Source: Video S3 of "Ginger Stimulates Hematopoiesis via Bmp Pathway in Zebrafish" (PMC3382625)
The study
The authors use living transgenic zebrafish embryos to test whether ginger extract and its purified compounds affect blood formation, including after red cells have been damaged with the chemical phenylhydrazine, and whether Bmp signalling is involved.

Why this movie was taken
It is the phenylhydrazine-only condition, with no ginger, for comparison with untreated and ginger-treated embryos. A Tg(gata1:dsRed) embryo was kept in 0.5 µg/ml phenylhydrazine from 33 to 48 hours after fertilization, washed extensively, and filmed under anaesthetic at 5 days. Single panel, fluorescence shown in greyscale: bright signal is dsRed driven by the gata1 promoter, which marks erythroid (red blood) cells. The field is a part of the tail beyond the proctodeum that includes the caudal artery (dorsal aorta); vessels and other structures are not labelled in the frames. 100 frames at 40 frames per second, 2.5 s in total. The stated field is 327 by 246 µm; no scale bar or clock is printed.

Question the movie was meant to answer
How many fluorescent cells travel through the caudal artery during the clip, and how do they move?

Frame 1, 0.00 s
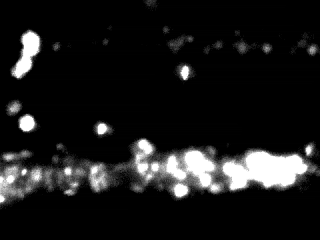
Blood in the zebrafish tail runs tailward through the caudal artery and returns through the caudal vein, with the caudal haematopoietic tissue lying between them. Thin intersegmental vessels branch up between the muscle blocks. At 5 days the heart normally drives a dense stream of red cells around this loop, while the haematopoietic tissue supports new blood production. Phenylhydrazine oxidizes haemoglobin and destroys red cells. Embryos this small survive severe anaemia because oxygen reaches their tissues by diffusion, so erythroid recovery can be followed. Here the drug was removed about three days ago, and without ginger the movie probes how many gata1:dsRed erythroid cells now circulate in the artery.

The erythroid cells are unevenly distributed. Many crowd the ventral band, merging into a saturated mass at one end and thinning to dimmer, separate cells at the other; this band is probably haematopoietic tissue and caudal vein. Above it only a few well-separated cells appear, and an elongated bright pair may sit in an intersegmental vessel. The dim row farther dorsally is too weak to assign to erythroid cells.

Such sparseness would fit persistent anaemia, but one frame cannot separate flowing cells from lodged ones, nor place the artery exactly. The ventral mass could be newly forming cells, pooled blood or both.

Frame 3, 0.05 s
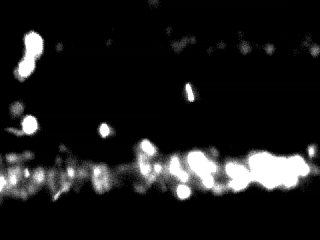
Blood is flowing despite the sparse erythroid cells, and the first clear traveller is in a fine vessel rather than the artery. One gata1:dsRed cell moves ventrally about 20 µm in 0.05 s, at a steady 400 µm/s once the shaking of the whole tissue is allowed for. It probably rides an intersegmental vein draining toward the caudal vein. Its lengthening along the path could be squeezing in a narrow vessel, tumbling, or blur from its speed and the tissue's shaking, since a lodged cell nearer the artery stretches a little too.

A second, dimmer cell enters just above the ventral band and slides lengthwise past a bright round cell. This is a candidate for arterial flow, though one short track cannot confirm the vessel. A faint streak within the band may be moving the opposite way, as venous return would.

The round cells, the dorsal pair and most of the ventral mass shift only with the whole tissue, so they are not flowing: lodged, retained in haematopoietic tissue, or outside vessels.

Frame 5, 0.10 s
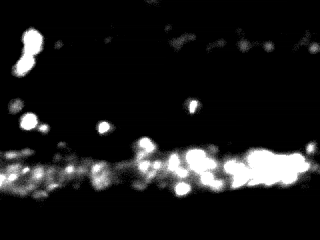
The candidate arterial cell now looks like a real traveller. After overlapping the bright round cell, it emerges beyond it, having covered about 23 µm in 0.05 s, or roughly 450 µm/s. It is the only obvious one in this presumed artery so far, so flow persists while erythroid cells remain scarce, which fits anaemia rather than stalled circulation.

Opposite flow is clearer along the ventral band's lower edge, where the streaked cell travels the other way at about 350 µm/s and another follows. This counterflow supports arterial outflow above venous return. Along the dense mass, a ventral spot brightens and a notch fills, so some cells there probably move past retained neighbours, though saturation prevents tracking them individually.

The intersegmental cell continues ventrally, easing from about 370 to 290 µm/s, while it shortens and changes its tilt. Tumbling or deformation could explain the change of shape, but the tissue is also shaking less than at 0.05 s, so part of the earlier length was probably blur.

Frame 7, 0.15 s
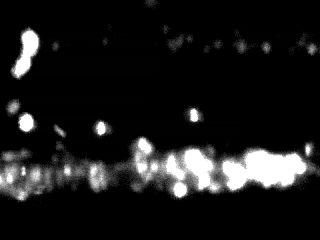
Flow through the loop appears to be entering a slower phase. The only traveller so far in the presumed artery continues tailward, but at about 380 µm/s relative to the tissue, down from roughly 450. The intersegmental cell slows too, from about 330 to 185 µm/s, while still heading ventrally. Slowing in both vessels probably reflects falling pressure between heartbeats, though narrowing or a change of depth could also contribute.

The arterial cell turns from a round spot into a thin streak that then reverses its tilt, which fits a flattened cell tumbling between face-on and edge-on views, although shaking of the tissue during each exposure could tilt a streak as well. The intersegmental cell rounds up and lengthens again, but the lodged round cells stretch the same way at 0.15 s, so tumbling is not needed to explain it.

Along the ventral edge of the band, two cells keep moving against the arterial direction at about 250–330 µm/s, supporting venous return. Part of the edge of the dense mass rearranges within 0.05 s, so cells probably pass along it beside retained ones. No second arterial cell has appeared, consistent with few circulating erythroid cells, although the interval is very short.

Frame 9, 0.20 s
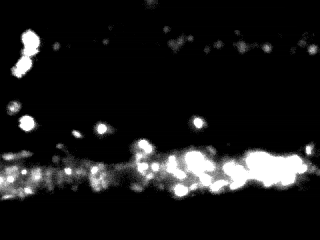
Blood flow has settled into a slower stretch rather than stopping. The lone erythroid cell in the presumed artery continues tailward at about 340 µm/s, and the intersegmental cell moves on ventrally at about 160 µm/s, little changed from its last speed. That both vessels stay slow together still fits a low-pressure part of the heartbeat, but a new acceleration is needed to establish a cycle.

Along the ventral edge, two cells keep returning against the arterial direction at roughly 200–300 µm/s. Beside the dense mass, an elongated cell becomes distinct and gaps shift, so some cells there are probably being carried past retained neighbours.

The intersegmental cell is now rounder, and so are the lodged cells, as expected if tissue motion had blurred them all. Still no second arterial cell follows, in line with scarce circulating erythroid cells.

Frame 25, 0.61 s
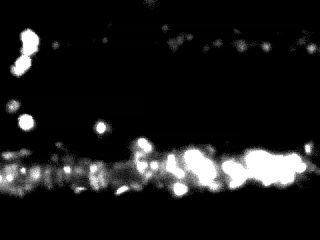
The heart now shows its pulse in the artery, supplying the acceleration missing earlier. The lone arterial cell, followed without a gap, surges tailward from about 0.33 s, reaches about 1,100–1,200 µm/s near 0.40 s, then slows to roughly 600 µm/s before leaving at about 0.58 s. The arterial count is therefore still one. This second slowing, about 0.4 s after the first, fits a heartbeat, though one repeat cannot give a firm rate. The cell lengthens and dims as it speeds up and shortens again as it slows, so much of its length was motion blur.

The intersegmental cell reaches the dorsal edge of the ventral band and creeps there at about 80 µm/s for some 0.15 s. It then slips in at 250–400 µm/s by about 0.56 s and begins to slide headward, partly overlapping retained cells. This supports drainage into the caudal vein, with a delay at the junction.

Along the ventral edge, two cells return headward at about 300–450 µm/s, varying less than arterial flow. The lodged cells and most of the ventral mass remain in place.

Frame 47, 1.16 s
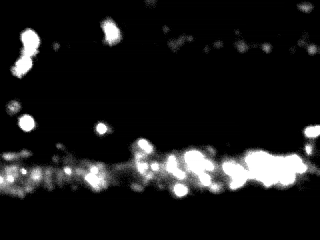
The artery is now feeding a branch. Two gata1:dsRed cells enter it close together at about 0.8 s on a new pulse, at roughly 1,500 µm/s, each drawn into a long streak by its speed. The leading cell continues tailward, slowing to about 430 µm/s as it reaches the edge of view. The follower almost halts beside the round lodged cell near 0.95 s, then climbs dorsally, probably in an intersegmental artery. It runs at about 550–650 µm/s, drops to roughly 330 around 1.1 s, then speeds up again. Slowing together in both vessels fits one shared pressure pulse.

Both are brighter than the earlier traveller, which had already left, so the artery has carried three cells, not one. That is still very few, consistent with persistent anaemia despite vigorous flow.

The first intersegmental cell completes its drainage: it slides headward across the dense mass, emerges near 1.0 s and runs along the ventral edge at about 250–370 µm/s. This makes the vessel it came down a vein feeding the caudal vein. As it overlaps a dim cluster, the cluster brightens because the cell has arrived, not because of new gata1 activity. The two earlier venous cells have left headward. A dim cell enters far dorsally, running headward, perhaps in the dorsal longitudinal vessel. The dorsal pair and round cells remain lodged.

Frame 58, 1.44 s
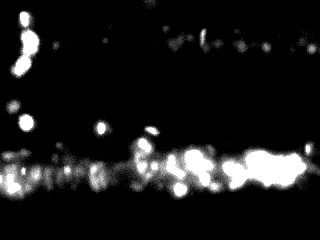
The circulation now shows its small detour loops. The cell that climbed the intersegmental artery leaves at the dorsal edge, and a matching cell runs headward there at about 600–700 µm/s, then descends toward the lodged pair at roughly 170–230 µm/s. It is probably the same cell, crossing the dorsal longitudinal vessel into an intersegmental vein, which would place the pair in or beside that vein. The dim dorsal cell also runs headward, at about 500 µm/s, then turns ventrally at about 370–430 µm/s into the vessel the first intersegmental cell used, further evidence that this one is a vein.

A fourth arterial cell shows one pulse clearly: about 1,500 µm/s near 1.3 s, falling to 400 by 1.44 s. Its streak shortens as it slows, so the length is mostly motion blur. With the earlier peaks near 0.4 and 0.8 s, this fits a beat roughly every 0.4 s.

The returning venous cell moves headward at about 260 µm/s, then nearly 400 after the arterial peak, perhaps a damped response; the cluster it overlapped dims again. Another cell enters at the tailward end of the dense mass and merges with it. Four arterial cells in 1.44 s is still sparse, despite strong pumping.

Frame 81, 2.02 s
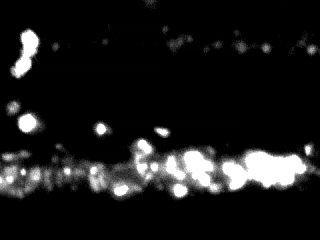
The heart drives another strong arterial pulse while the intersegmental detours return erythroid cells ventrally. The fourth arterial cell surges from about 370 µm/s to nearly 1,600 near 1.65 s and leaves tailward. A fifth enters at about 1,200 µm/s near 1.74 s, still within that pulse, passes the second round cell at about 800 and slows to roughly 270 by 2.0 s. As in the earlier beats, flow rises quickly and then decays.

The cell above the lodged pair has passed it and descends at roughly 200 µm/s until it overlaps the bright round cell. The pair therefore does not block this presumed vein. The dim cell from the dorsal vessel descends its own vein at about 250–430 µm/s, reaches the band by about 1.92 s and begins to drift headward, as the first intersegmental cell did.

A bright venous cell, probably the one that entered the dense mass from the tailward side at 1.3 s, passes a retained ventral cell and speeds up headward from about 240 to 400 µm/s. Smaller ones follow it into the mass. Most retained cells stay put, and five arterial cells in 2 s still fits anaemia with good pumping.

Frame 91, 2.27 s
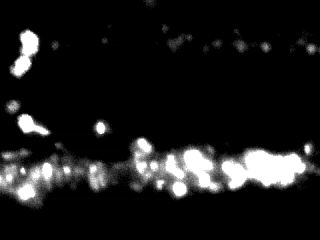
The circulation now delivers a new arterial pulse and completes an intersegmental return. The fifth arterial erythroid cell accelerates from about 500 to 1,100 µm/s by 2.12–2.15 s, then leaves tailward. This follows the previous surge by roughly 0.4 s, in step with the earlier beats. A sixth cell then enters and streaks past the round lodged cell at about 800 µm/s, so the arterial count is about six.

The descending intersegmental cell emerges from behind that round cell, crosses arterial level without being swept tailward, and enters the ventral band. This strengthens the case for a vein draining to the caudal vein. It slows from about 330 to 80 µm/s while arterial flow is still fast, so the cause is probably local: a wider channel or resistance at the junction, like the delay shown by the first intersegmental cell.

The bright venous cell passes retained cells headward at about 400 µm/s, dipping to roughly 260–340 near 2.15 s before recovering. Its speed varies far less than the arterial cells', so the pulse is damped by the time it reaches the vein; one cell cannot show a consistent lag. Most retained cells remain fixed; pumping is strong, but circulating erythroid cells are few.

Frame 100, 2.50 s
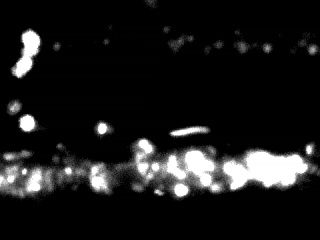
The artery delivers one last pulse as detoured cells rejoin venous return. The sixth arterial cell slows from about 700 to 350 µm/s near 2.4 s, then accelerates to roughly 1,250 µm/s by 2.50 s, about one beat after the previous upstroke. Its streak lengthens with speed, again mostly motion blur. It passes the second round cell, which stays lodged.

The intersegmental cell sinks through the ventral band at about 100 µm/s, then turns headward near 2.4 s and speeds up to 150–190 µm/s. This turn supports its entry into the caudal vein, although it partly overlaps a retained cell. Along the ventral edge a cell returns headward at roughly 150–390 µm/s. It is probably the dim cell that came down from the dorsal vessel, which overlapped retained cells on the way; it again brightens the dim cluster as it arrives.

No seventh arterial cell is clear, though a smear too faint to count lies beside the round lodged cell at the end: about six in 2.5 s, moving in pulses. Because flow is vigorous, the sparseness probably reflects persistent anaemia, with many gata1:dsRed cells retained ventrally. Unlabelled blood cells would escape this count, and judging recovery requires the untreated and ginger-treated embryos.

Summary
The heart drives blood tailward through the caudal artery. Some crosses thin intersegmental vessels, and blood returns headward through the caudal vein beside haematopoietic tissue. Vessel names are inferred from flow, as nothing outlines them. About three days after phenylhydrazine removal, this loop runs briskly but carries few gata1:dsRed cells.

At the start, one erythroid cell descends an intersegmental vessel, enters the ventral band by 0.56 s, turns headward and emerges near 1.0 s as a venous cell. A dim cell travels down the artery in surges and leaves by about 0.58 s. Two brighter cells enter the artery near 0.8 s; the leader continues tailward while the follower climbs a side branch. A matching cell descends another intersegmental vessel, reaches the band by 2.27 s and turns headward near 2.4 s. A dim cell from the dorsal vessel descends where the first one did and probably returns headward too. Further arterial cells enter near 1.3, 1.7 and 2.25 s, the last accelerating at 2.50 s. Throughout, venous cells return more steadily, and most of the ventral mass, the dorsal pair and two round cells stay put.

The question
About six fluorescent cells enter the visible artery in 2.5 s; five continue along it and one diverts into an intersegmental branch. They pass just beyond the second round cell near 0.33, 0.86, 0.92, 1.36, 1.85 and 2.41 s, the third turning dorsally there. All travel tailward, mostly singly, in surges between roughly 270 and 1,600 µm/s; long streaks mark the fast phase.

The movie answers count and motion clearly for bright, in-focus cells. Dim, out-of-focus or unlabelled cells may be missed. The companion movies give the scale. In the untreated 5-day embryo the artery carries a nearly unbroken stream, and with ginger at 5 days at least a dozen cells pass in 2.5 s. At 3 days after the same phenylhydrazine dose none pass. The six cells here therefore suggest slight recovery within persistent anaemia, but these are single, different embryos with unmatched display brightness.

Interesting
1. Two round cells near arterial level and the dorsal pair never travel, though blood cells pass them. They could be adherent erythroid cells, or macrophages outside the vessels holding engulfed dsRed. Immobility is certain, identity a guess. A macrophage reporter with a vessel reporter would distinguish these.

2. Many gata1:dsRed cells stay in the ventral band while the circulation is sparse. The untreated and ginger-treated companions also hold stationary bright cells there, so retention itself is not special to anaemia; the empty artery is. Whether the retained cells here are regenerating or trapped and damaged is not clear, and saturation hides individual cells. Division labelling, a haemoglobin stain and repeated imaging over days could separate these.

3. Arterial surges recur about every 0.42 s, near 140 beats per minute, and the lodged dorsal pair rocks at the same rate, an independent sign of the pulse. Arterial speed swings by roughly 400 µm/s around 720, venous speed by only about 30 around 330, so the pulse is strongly damped across the loop, probably by vessel compliance and the small vessels. Any venous lag is not resolved. In 2-day embryos with experimentally lowered haematocrit, heart rate and caudal artery flow were maintained (PMC10721208), which fits the brisk flow here. Filming the heart and both vessels together with dense tracer particles would test damping, and show whether phenylhydrazine anaemia alters pumping.

